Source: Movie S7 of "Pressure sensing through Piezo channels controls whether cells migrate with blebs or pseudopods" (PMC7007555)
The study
The authors use a "cell squasher", a plunger pressing on an agarose overlay, to apply defined uniaxial loads to Dictyostelium amoebae chemotaxing to cyclic AMP under the agarose, and examine how the cells move and what their cytoskeleton does.

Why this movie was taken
It follows myosin II before and after loading. The green signal should be GFP–myosin II (GFP–MhcA), given in the figure legend as expressed in Ax2 cells, under 0.5% agarose with a 400 Pa load; these details are from the text, not printed in the frames. Single panel, labelled "No load" then "Load applied". An asterisk is the authors' mark for a bleb, a rounded, abruptly expanding projection. The printed clock, read as h:min:s, runs from 00:01:04 to 00:10:30, apparently about 2 s per distinct frame. Scale bar 15 µm.

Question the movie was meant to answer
Does the distribution of myosin II in the cell change when load is applied, and if so, where and how quickly?

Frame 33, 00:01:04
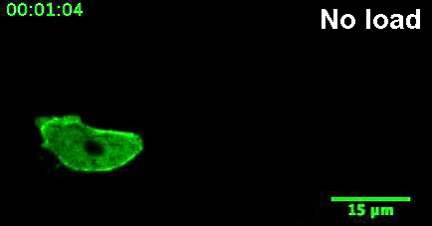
This is a single Dictyostelium amoeba crawling under agarose, and its motor protein myosin II is the system to watch. Myosin II exists as soluble molecules in the cytoplasm and as bipolar filaments that bind cortical actin and pull on it. Filament assembly is controlled largely by heavy-chain phosphorylation, so the motor can move between the two pools within seconds. In other studies of chemotaxing cells, it gathers at the rear and flanks, where contraction retracts the tail, suppresses side projections and raises the internal pressure that drives blebs. The experiment asks whether squeezing the cell shifts this balance, and where.

Before load, GFP–myosin II is divided between the two pools: much of it fills the cytoplasm, while a thin, uneven rim shows motor already on the cortex along both flanks and around the smooth, rounded end. The cell is about 21–22 µm long. Over the preceding minute the ragged end gains about 2.5 µm while the rounded end draws in by about 3 µm, so the ragged end is the front and the motor-lined rounded end the rear. The rim sharpens abruptly at 00:00:58 together with the round area that excludes the motor, probably the nucleus, so part of its strength depends on the plane of focus. At the front, weaker signal extends beyond a bright cortical line, perhaps a young projection over older cortex.

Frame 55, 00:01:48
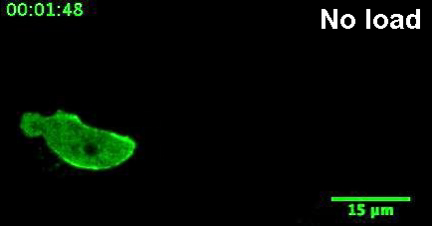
The cell keeps crawling ragged end first: it pushes out a projection there while the smooth, rounded rear draws in. The small projection at the front grows by about 3 µm in 44 s into a knob on a narrow neck, while the opposite end retracts by a little over 1 µm. Such gradual growth fits a pseudopod driven by actin polymerization better than one abrupt bleb, although actin is not labelled and a small bleb could have started it.

The myosin II line across the projection's base fades by about 00:01:34, leaving the knob continuous with the body. Myosin filaments there probably disassembled or detached as the old cortex was remodelled. The knob contains cytoplasmic motor but little distinct rim, whereas the rear flanks keep theirs. This is the unloaded baseline: cortical myosin remains biased rearward, with a large cytoplasmic pool.

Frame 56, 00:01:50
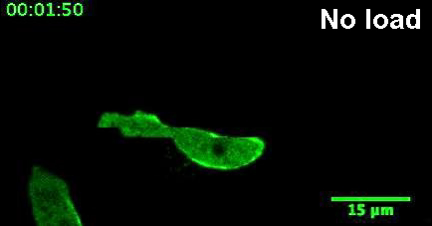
The amoeba keeps its unloaded organization, and its apparent stretching into two lobes joined by a thin bridge is almost certainly not a real shape change. Its nucleus-like region seems to travel about 25 µm in 2 s, far beyond amoeboid speed, while the front knob shifts only about 15 µm and is cut off along straight edges. The field was probably moved during a line-by-line scan, so the cell was recorded at successive offsets. The waist therefore cannot be read as constriction, nor the forward lobe as a new pseudopod. GFP–myosin II still lines the rounded rear and lower flank over a large cytoplasmic pool.

A second amoeba is now visible because the field moved, not because it crawled in. Its cytoplasm is dimmer, perhaps from lower expression or a different focal height, but cortical myosin again marks one flank and is weak at the tapered end. That end may be its front, though its direction of travel is not yet known.

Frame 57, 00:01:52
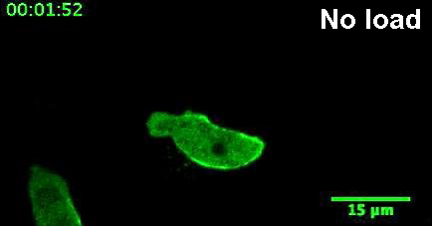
The amoeba is intact and still in its unloaded state, which confirms that the two-lobed shape was produced by the field moving mid-scan. Its nucleus-like region and rounded rear are where they were 2 s ago, and the front is again joined to the body by a broad neck. A real constriction would be unlikely to vanish so completely in that time.

The front knob, now about 5 µm across, still holds mostly cytoplasmic GFP–myosin II with little distinct rim. The motor lines the rear and lower flank, but also a short stretch of cortex on the upper shoulder just behind the knob. The rearward bias is therefore not exclusive: contractile filaments reach close to the front, where they probably stiffen the sides and help confine protrusion to the knob. The neighbouring cell keeps its one-sided cortical enrichment and shows no clear advance.

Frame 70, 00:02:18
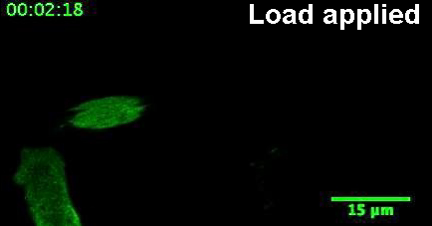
Before the load arrives, the first amoeba keeps its rear and lower-flank myosin while its neck broadens and the bump on its upper shoulder smooths out. GFP–myosin II there becomes a more continuous line, probably contractile cortex taking in the bump. Its front gains only about half a micrometre. The neighbour's tapered end advances almost 3 µm in 24 s and becomes broad and blunt with little cortical motor, which supports my guess that this end is its front.

The load label comes on between 00:02:16 and 00:02:18, and the first cell appears about 19 µm away as a smaller lens with torn ends and no rim or nucleus-like region. The neighbour's flanks have not moved, so this is not simply a shift of the whole field: the press, probably through the agarose, has dragged this cell sideways. Motion and defocus during the scan explain its torn shape, so neither shrinkage nor loss of cortical myosin can be inferred. The neighbour keeps its flank myosin, with no obvious cortical surge yet, and its small new side bulge may be scan distortion.

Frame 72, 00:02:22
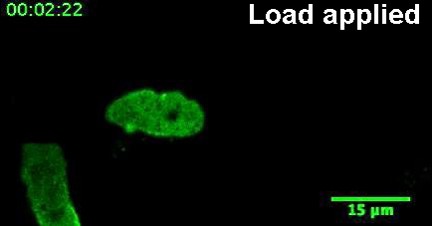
The first amoeba has come through the start of loading intact but changed: within 4–6 s its 24 µm elongated body, with its front neck, has become a compact oval about 19 µm long. It has a closed outline and a nucleus-like region, so the torn lens was a motion or focus artefact. Its edge is now scalloped into shallow lobes, with a spot of GFP–myosin II in the deepest cleft on one side and a small, motor-containing knob on the other. The lobes could be cortex buckled by the press or young rounded projections, but they barely change over 2 s, so none is shown expanding.

The myosin II rim, brighter than the cytoplasm before load, is now slightly dimmer than it, at about 0.9 times its level. The section is also about a tenth smaller, so the plane probably no longer cuts the widest part of the cell, and loss of cortical myosin is not shown. No broad cortical recruitment has appeared; filament assembly may simply need longer. The cell has settled about 9 µm nearer the neighbour with specks beside it moving too, so it was carried and did not crawl.

The neighbour keeps its flank myosin and gains another 1 µm at its motor-poor front, so load has not stopped it protruding. Its side bulge has flattened, so it was either short-lived or scan distortion.

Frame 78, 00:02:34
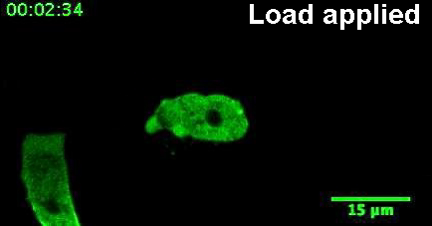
The loaded amoeba now carries a new rounded knob at its tapered end, away from the nucleus-like region. The tip shows only a slight irregularity until 00:02:28, but by 00:02:32 it has a projection about 2 µm wide, filled with GFP–myosin II and without a distinct rim. That speed and shape suggest a bleb, cytoplasm driven out where membrane detaches from cortex. A focus change could instead have revealed it, because both cells dim at 00:02:30 and then brighten. The older side knob persists, so it is not a fleeting buckle.

Myosin II still shows no broad move to the cortex 16–18 s into loading. The cleft spot fades and a small focus appears on the rounded end's shoulder, but the rim stays thin and beaded. The brighter cytoplasm and enlarged nucleus-like region probably reflect the focal plane or flattening. The cell's shift of about 8 µm is passive: adjacent debris travels with it while the neighbour's flanks stay put, so the agarose is probably sliding it over the substratum.

The neighbour, meanwhile, crawls on under load. Its motor-poor front advances about 2 µm in 12 s, no slower than before the press, and its flank line stays at least as bright relative to the cytoplasm. Load therefore does not immediately stop protrusion or clear myosin from the cortex in every cell.

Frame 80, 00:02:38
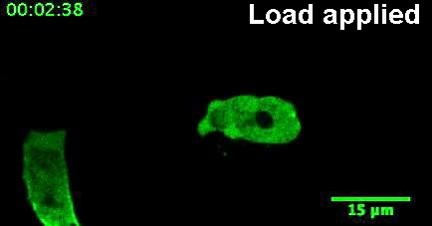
The amoeba's tapered end keeps remodelling under load, while most of its myosin II stays in the cytoplasm. The end knob has now lasted about 6 s without further clear growth, and its base has broadened into the body. Fast appearance followed by a stall fits a bleb better than a brief focus change, though expansion was never followed directly. The bump on that end's opposite shoulder rounds into a blunt lobe about 2 µm wide, perhaps another small bleb or buckled cortex. GFP–myosin II fills both without a distinct rim, and the region between them that excludes it becomes clearer, possibly a vacuole.

At the rounded end, the myosin focus persists in a shallow indentation, so it is probably a small contractile patch. Cortical recruitment remains local at just over 20 s of load. The cell's roughly 10 µm displacement is passive, because nearby debris travels with it. The neighbour keeps its flank myosin and advances by about half a micrometre at most.

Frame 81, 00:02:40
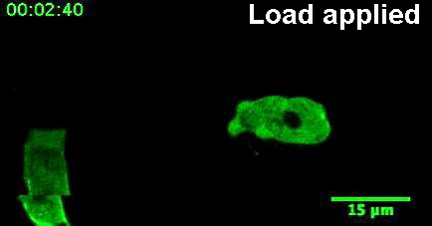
The loaded amoeba holds its shape and myosin II distribution over these 2 s, so about 22–26 s of load has still not produced broad cortical recruitment. The cell remains about 19 µm long, and its end knob, opposite shoulder lobe and older side bump all persist without measurable expansion. GFP–myosin II fills them but draws no distinct rim, consistent with blebs that have stalled, although buckled cortex remains possible for the two lobes.

The myosin focus on the rounded end's shoulder persists in its indentation, strengthening the case for a small contractile patch there. The poorly labelled region behind the end knob becomes less distinct, which weakens my suggestion of a vacuole; it may be a thinner or differently focused part of the cell.

The roughly 6 µm shift is again passive, because nearby debris moves equally. The neighbour's straight-edged break is a mid-scan offset, not fragmentation, and its flank myosin remains visible.

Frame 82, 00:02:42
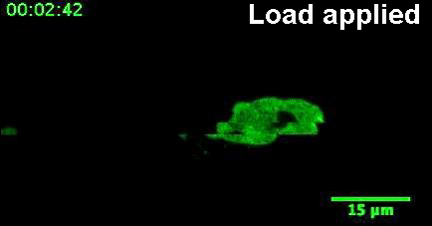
The loaded amoeba is probably still whole and has not visibly redistributed its myosin II. Its lower portion lies about 10 µm from where it was, cut along a straight edge, and nearby debris shifts by the same distance, so the field moved mid-scan. The isolated scrap beyond the tapered end sits where that offset would place the lower edge of the end knob, so it is not evidence of shed cytoplasm or a burst bleb. The apparent opening of the nucleus-like region has the same cause.

The portion scanned before the main jump is more trustworthy: GFP–myosin II still fills the cytoplasm behind a thin rim, and the bright focus on the rounded end's shoulder remains, consistent with a lasting contractile patch. Broad cortical recruitment is therefore still not evident about 24–28 s into loading, although the sheared lower cortex cannot be judged. The neighbour has almost left the field with this displacement, not by migrating, so its response can no longer be followed here.

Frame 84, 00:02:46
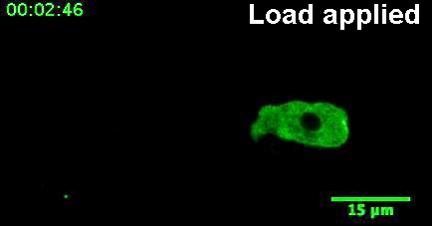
The amoeba is whole and still polarized under load, confirming that its broken outline was a mid-scan offset rather than rupture. About 28–32 s into loading it remains roughly 18–19 µm long, with GFP–myosin II mostly cytoplasmic behind a thin, patchy rim. The lower cortex can be judged again and shows no broad recruitment.

The local exception persists: the rounded end's focus is now a short bright arc along the cortex, in the shallow dent. Probably a few filament clusters are pulling there, but clearer focus could account for its sharper shape.

The tapered end keeps its blunt shoulder lobe and motor-containing end knob, now seen as a hooked tip beside a concave flank. Neither visibly grows from 00:02:44 to 00:02:46, as expected of stalled blebs or buckled cortex. The nucleus-like region, about 4 µm across, looks rounder mainly because the distortion has gone; its size leaves a vacuole possible. The cell's shift of about 6 µm is passive, since faint debris beside it moves too.

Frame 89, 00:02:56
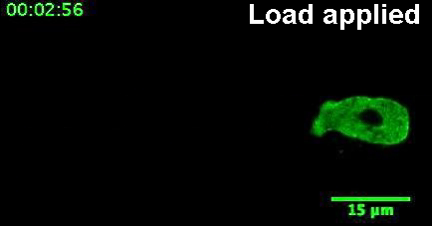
The loaded amoeba appears to be starting to move myosin II to its cortex more widely, at roughly 38–42 s of load, though the change is still small. The bright arc at the rounded end is strongest at 00:02:48 and fades by 00:02:50. A thinner GFP–myosin II line then becomes more continuous around that end, and by 00:02:54–00:02:56 small bright points also dot both flanks. These are probably filament clusters assembling on cortical actin from the large cytoplasmic pool, which remains bright. A sharper focal plane could exaggerate the rim, so this is a tentative onset.

The shallow dent beside the former arc rounds out, so that patch was short-lived rather than lasting. Local contraction may have relaxed there, or internal pressure may have pushed the cortex out.

The cell stays about 18 µm long, and its end knob and shoulder lobe persist without clear growth. Its displacement is passive, since the adjacent speck keeps pace, so load has not yet produced visible migration or a new bleb here.

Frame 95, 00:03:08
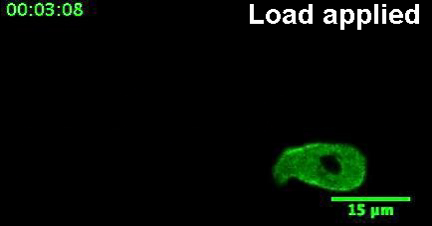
The loaded amoeba holds its modest cortical myosin II without clearly adding to it. About 50–54 s into loading, thin, beaded GFP–myosin II lines run along both flanks and around the rounded end, and they recur through changes in cell position, so a single moment of sharp focus is unlikely to explain them. Relative to the cytoplasm, however, the rim stays level from 00:02:56 and remains below most of the unloaded values. The cytoplasm dims by about a tenth, but rim and whole section dim similarly, so bleaching or a small focus change explains it better than soluble motor moving to the cortex.

The tapered end also remodels: the notch behind its shoulder lobe fills out, a brighter myosin line follows that edge from about 00:03:00, and the end knob dims and merges into a broader, hooked tip. Probably a contractile cortex has formed under these stalled projections and is absorbing them. The cell shortens by about 1 µm, but its brief bulging at 00:03:06 reverses within 2 s and is probably mid-scan movement, so no new bleb or clear migration is shown.

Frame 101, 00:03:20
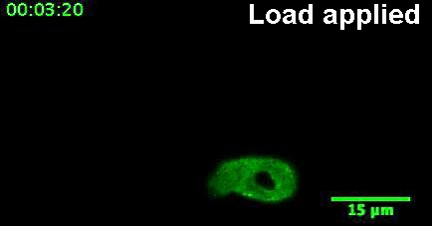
The loaded amoeba drifts out of focus, so its cortical myosin II cannot be followed reliably here. The GFP–myosin II line on the tapered end's shoulder is distinct until about 00:03:12, then weakens, and by 00:03:20, roughly 62–66 s into loading, the rim around the rounded end is also less continuous. The whole outline softens from about 00:03:14 and the section shrinks by more than a tenth, so the plane is probably moving away from the cell's widest level, and this is not evidence that filaments left the cortex. Short bright clusters still show along the opposite flank, including near the concave notch, against an abundant cytoplasmic pool, so some cortical motor clearly remains.

The hooked tip becomes dimmer and blunter and its notch shallower, which could continue the absorption of the old knob or simply be the same defocus. The cell measures about 17 µm, but for the same reason real shortening is not shown. Its brief change in outline at 00:03:14 probably reflects mid-scan movement, and no new bleb is evident. Its displacement of about 13 µm comes in jumps, including a reversal, and is too fast to be crawling.

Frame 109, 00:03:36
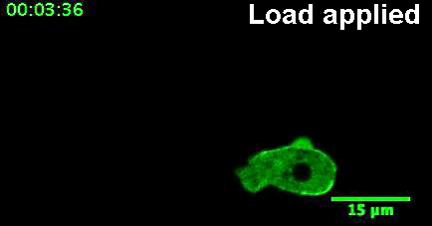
The loaded amoeba makes its clearest bleb so far, about 80 s into loading. At 00:03:34 its flank beside the nucleus-like region bulges only slightly; 2 s later a smooth dome about 4 µm wide and 2 µm high stands there. Soluble GFP–myosin II fills it without a distinct rim, while a faint myosin line appears to cross its base. This is probably old cortex left behind as pressure drove the membrane outward.

Cortical myosin II is now plain along both flanks and brightest around the rounded end, where contraction could help raise the pressure. Relative to the cytoplasm, though, the rim has only returned to about 1.1, within its range before load, and it did so as the cell came back into focus after nearly vanishing at 00:03:30. The section has also regained its unloaded area and a length of about 19–20 µm. When the rim recovered, or whether it had ever truly been lost, is therefore unknown. The tapered end's notched outline with a small pointed tip may likewise have come back into view without forming anew.

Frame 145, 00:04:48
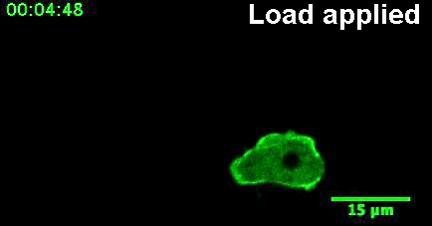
The loaded amoeba is now blebbing along one flank and rebuilding a contractile cortex over each bleb. The first dome reaches about 6 µm wide and 3 µm high by 00:03:48, then stalls. It is brighter than the cell body, probably because organelle-free cytosol rich in soluble GFP–myosin II fills it. The old cortex stays visible across its base for at least 36 s. By 00:04:12 a myosin rim appears on the dome's outer edge and a small bump stands beside it; 2 s later this is a full second dome, as abrupt as expected of a bleb. The two merge by about 00:04:36, the line beneath them fades, and motor collects along the new outline.

The rest of the rim weakens until about 00:04:00, then climbs. From about 00:04:38 it thickens around the tapered end too, and by 00:04:48, about 150 s into loading, it stands at about 1.3 times the cytoplasm, just reaching the highest unloaded level. The cytoplasm dims by nearly a tenth while the cell's total signal and section area hold steady, so bleaching is a poor explanation and soluble myosin assembling on cortical actin a good one. Recruitment is broad and no longer concentrated at the rounded end. The tapered tip smooths without rounded expansion.

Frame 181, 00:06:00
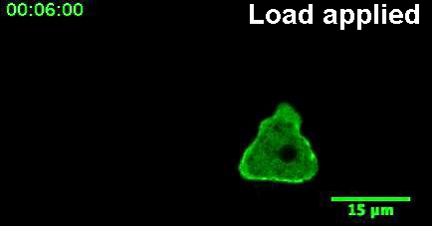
The loaded amoeba turns its blebbing flank into a new leading edge, which extends about 5 µm while the cell narrows from about 18 to 15 µm. The opposite edge follows by only a little over 1 µm, so this is mostly protrusion and change of shape, with little travel of the cell body. A knob appears at 00:04:54 on the second dome's site and is a dome 2 s later, marked by the authors; it is filled with soluble GFP–myosin II but has no distinct rim, and the rebuilt cortex crosses its base. A small bump appears on it at 00:05:20, then a broader dome by 00:05:36. The basal line disappears by 00:05:48, and a narrower projection caps it at 00:06:00. Successive blebs, with old cortex dismantled beneath them, probably ratchet this edge forward.

Cortical myosin reaches its peak here, about 1.4–1.5 times the cytoplasm from 00:05:00 to 00:05:30, roughly 160–195 s into loading and clearly above any unloaded value. It then eases and is polarized: weak at the new front, but lining the opposite edge and flanks. The old tapered end brightens, then becomes a rounded rear corner as its rim thins. Contraction there probably draws in the sides and supplies pressure for blebbing. By about 220 s of load the cell has a new front, although a chemoattractant cue could also set its direction.

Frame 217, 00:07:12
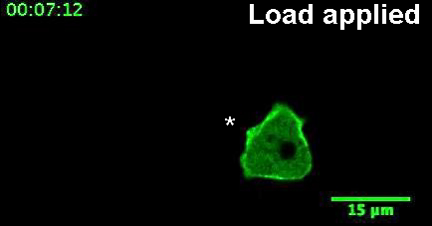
The loaded amoeba stops extending its new front and blebs from its flank instead, so the directed protrusion was brief or has paused. The narrow front projection broadens into the body by 00:06:24, but its tip gains no ground. GFP–myosin II then brightens along both edges beside it, probably because contractile cortex forms there and restrains further expansion.

By 00:06:36 the authors' marked bleb emerges from the flank away from the nucleus-like region. It reaches about 2 µm high by 00:06:48, full of soluble motor, while the old cortex stays bright across its base. It then stalls, and by 00:07:12 it is flatter and more angular, with myosin along its outer edge, suggesting cortex reassembly and contraction. Smaller bumps appear toward the rear corner of the same flank, perhaps new blebs. The rear keeps a thinner myosin line, so at almost 5 min of load recruitment is again distributed around the cell, with pressure probably escaping wherever cortex is weak.

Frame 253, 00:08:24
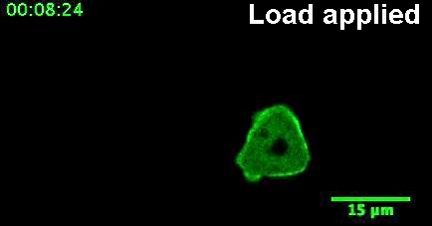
The loaded amoeba still makes local protrusions but gains no ground, as contractile cortex forms around most of its edge. The marked flank bleb flattens beneath a bright GFP–myosin II line by 00:07:36, consistent with cortex reassembly and contraction restoring the flank. The former front then broadens: by 00:07:48 a bright, motor-filled crescent occupies the hollow between its tip and that flank, with a faint line along its inner side. This is probably a shallow bleb over old cortex. By 00:08:12 the line is gone and a thin myosin rim follows the new, smoother outline.

At the rear corner, the bumps I suspected were blebs do grow. One reaches about 2 µm by 00:07:48, lingers without a distinct rim, then partly retracts by 00:08:24 as its edge brightens; the other persists as a rounded knob. Myosin II remains strongest along the rear and the flank opposite the former bleb, about 6 min into loading. The cortical recruitment is therefore sustained, but probably contains scattered blebs without establishing one dominant front.

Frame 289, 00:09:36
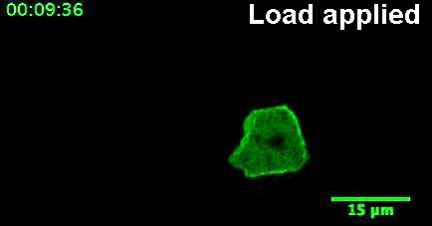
The loaded amoeba blebs again, now mainly along the flank that blebbed before, and most of the new outline gains a contractile rim. By 00:08:36 the slight bump beside the former front is a dome about 4 µm wide and 2 µm high, full of soluble GFP–myosin II, with old cortex across its base. A shallower one appears lower on that flank by 00:08:48, and the far shoulder of the former front also swells slightly, with a faint line inside it. The first dome stays small until 00:09:02, then abruptly widens toward the lower one by 00:09:06, leaving a notch where the membrane probably stays attached to cortex.

The base line of the first bleb then weakens while motor edges its outer surface, squaring off the former front without advancing it; an inner line at 00:09:36 suggests incomplete cortex dismantling or renewed detachment. The rear knob flattens into a myosin-lined edge by 00:09:12, consistent with contraction, but the neighbouring corner extends about 1.5 µm into a point, too gradually to call a bleb. More than 7 min into loading, myosin remains strong on the opposite flank and rear, probably steering pressure toward the weaker side.

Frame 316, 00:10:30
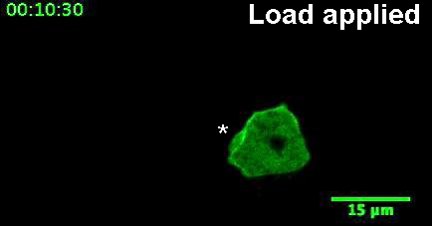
The loaded amoeba blebs once more from its active flank. The line inside the earlier bleb fades by 00:09:54, supporting incomplete cortex dismantling over renewed detachment, and by 00:10:04 that bulge has flattened into a straight edge, consistent with contraction of its new cortex. A marked bleb then fills the hollow between this edge and the pointed corner within about 8 s, reaching roughly 5 µm wide and 1–1.5 µm high. Soluble GFP–myosin II fills it, while the old cortex remains bright across its base through 00:10:30. In other work, chemotaxing Dictyostelium bleb preferentially from concave regions, where membrane tension helps pull membrane from cortex (PMC5532237), and that may have helped here.

The myosin line on the opposite flank and rear weakens from about 00:10:12. The rim falls from about 1.3 to 1.1 times the cytoplasm in some 10 s, back within its unloaded range, while the cytoplasm brightens by about 6% and total signal and section area stay constant. That fits filaments disassembling into the soluble pool better than bleaching, though a small focus change could contribute. After just over 8 min of load, cortical recruitment therefore looks dynamic rather than fixed, and blebbing still produces no net advance.

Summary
Myosin II exchanges between a soluble pool and contractile filaments on cortical actin, which restrain protrusion and can raise the pressure that drives blebs. Before load (to 00:02:16), the amoeba extended a motor-poor front and kept GFP–myosin II along its rear and flanks. When the load label came on (by 00:02:18), the cell was dragged sideways and became a compact oval with a scalloped edge and a faint rim. The rim was back at its unloaded level by 00:03:36, reached the top of that range by 00:04:48 and peaked at 00:05:00–00:05:30.

From 00:03:36 the cell made blebs filled with soluble motor over a persisting line of old cortex. Their new edges often gained myosin, then flattened or became the new outline. One edge extended about 5 µm by 00:06:00 while the rear followed by little over 1 µm; the cell then stalled while still blebbing, mainly from one flank. At 00:10:30 its rim was weaker. Early jumps in position were passive sliding or field movement, not crawling.

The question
Partly. Myosin II does redistribute after load, around most of the cortex and later onto bleb edges. Its rim was 1.0–1.3 times as bright as the cytoplasm before load, about 1.1 at 00:03:36, 1.34 at 00:04:48 and up to 1.46 at 00:05:00–00:05:30, with the rear and flanks brightest at 00:06:00. The gain above baseline therefore shows about 2.5 min after loading. Between 00:03:36 and 00:05:00 the cytoplasm dimmed while total signal and section area held, so bleaching does not explain it.

Faster recruitment cannot be judged: until 00:03:34 the section was smaller and sometimes out of focus. One cell without an unloaded time control cannot prove that load caused the gain, but other work found up to 250% more cortical myosin II in Dictyostelium confined to 1.7 µm channels (PMC5051935).

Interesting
First, the two cells responded differently. The tracked cell lost its elongated shape and its rim looked weaker at 00:02:22, whereas the neighbour kept its flank myosin and advanced its front about 4 µm from 00:02:16 to 00:02:38. The tracked cell may have lost its grip and been dragged, or its rim may simply have left the focal plane, which is the likelier cause of the weakening. Imaging z-stacks with a membrane marker through loading would separate these.

Second, old cortex kept its myosin line beneath the first dome for at least 36 s (00:03:36–00:04:12). In other work, myosin accumulates in the old cortex left under blebs before it is fully degraded, and was proposed to help break it down (PMC9037949); here it might do that or delay it. The persistence is clear, the role speculative. Co-imaging actin and comparing lifetimes of this old cortex with and without load, and in cells with non-disassembling 3×Ala myosin, would test it.

Third, the rim fell from about 1.3 to 1.1 times the cytoplasm between 00:10:12 and 00:10:22 although the load label remained, with total signal constant. The cell may be adapting, or recruitment may fluctuate, as a smaller dip near 00:08:00 suggests. Confidence is moderate, since focus may have changed and the force is not shown. Longer recordings with measured force, a cytosolic reference and load removal would distinguish these.

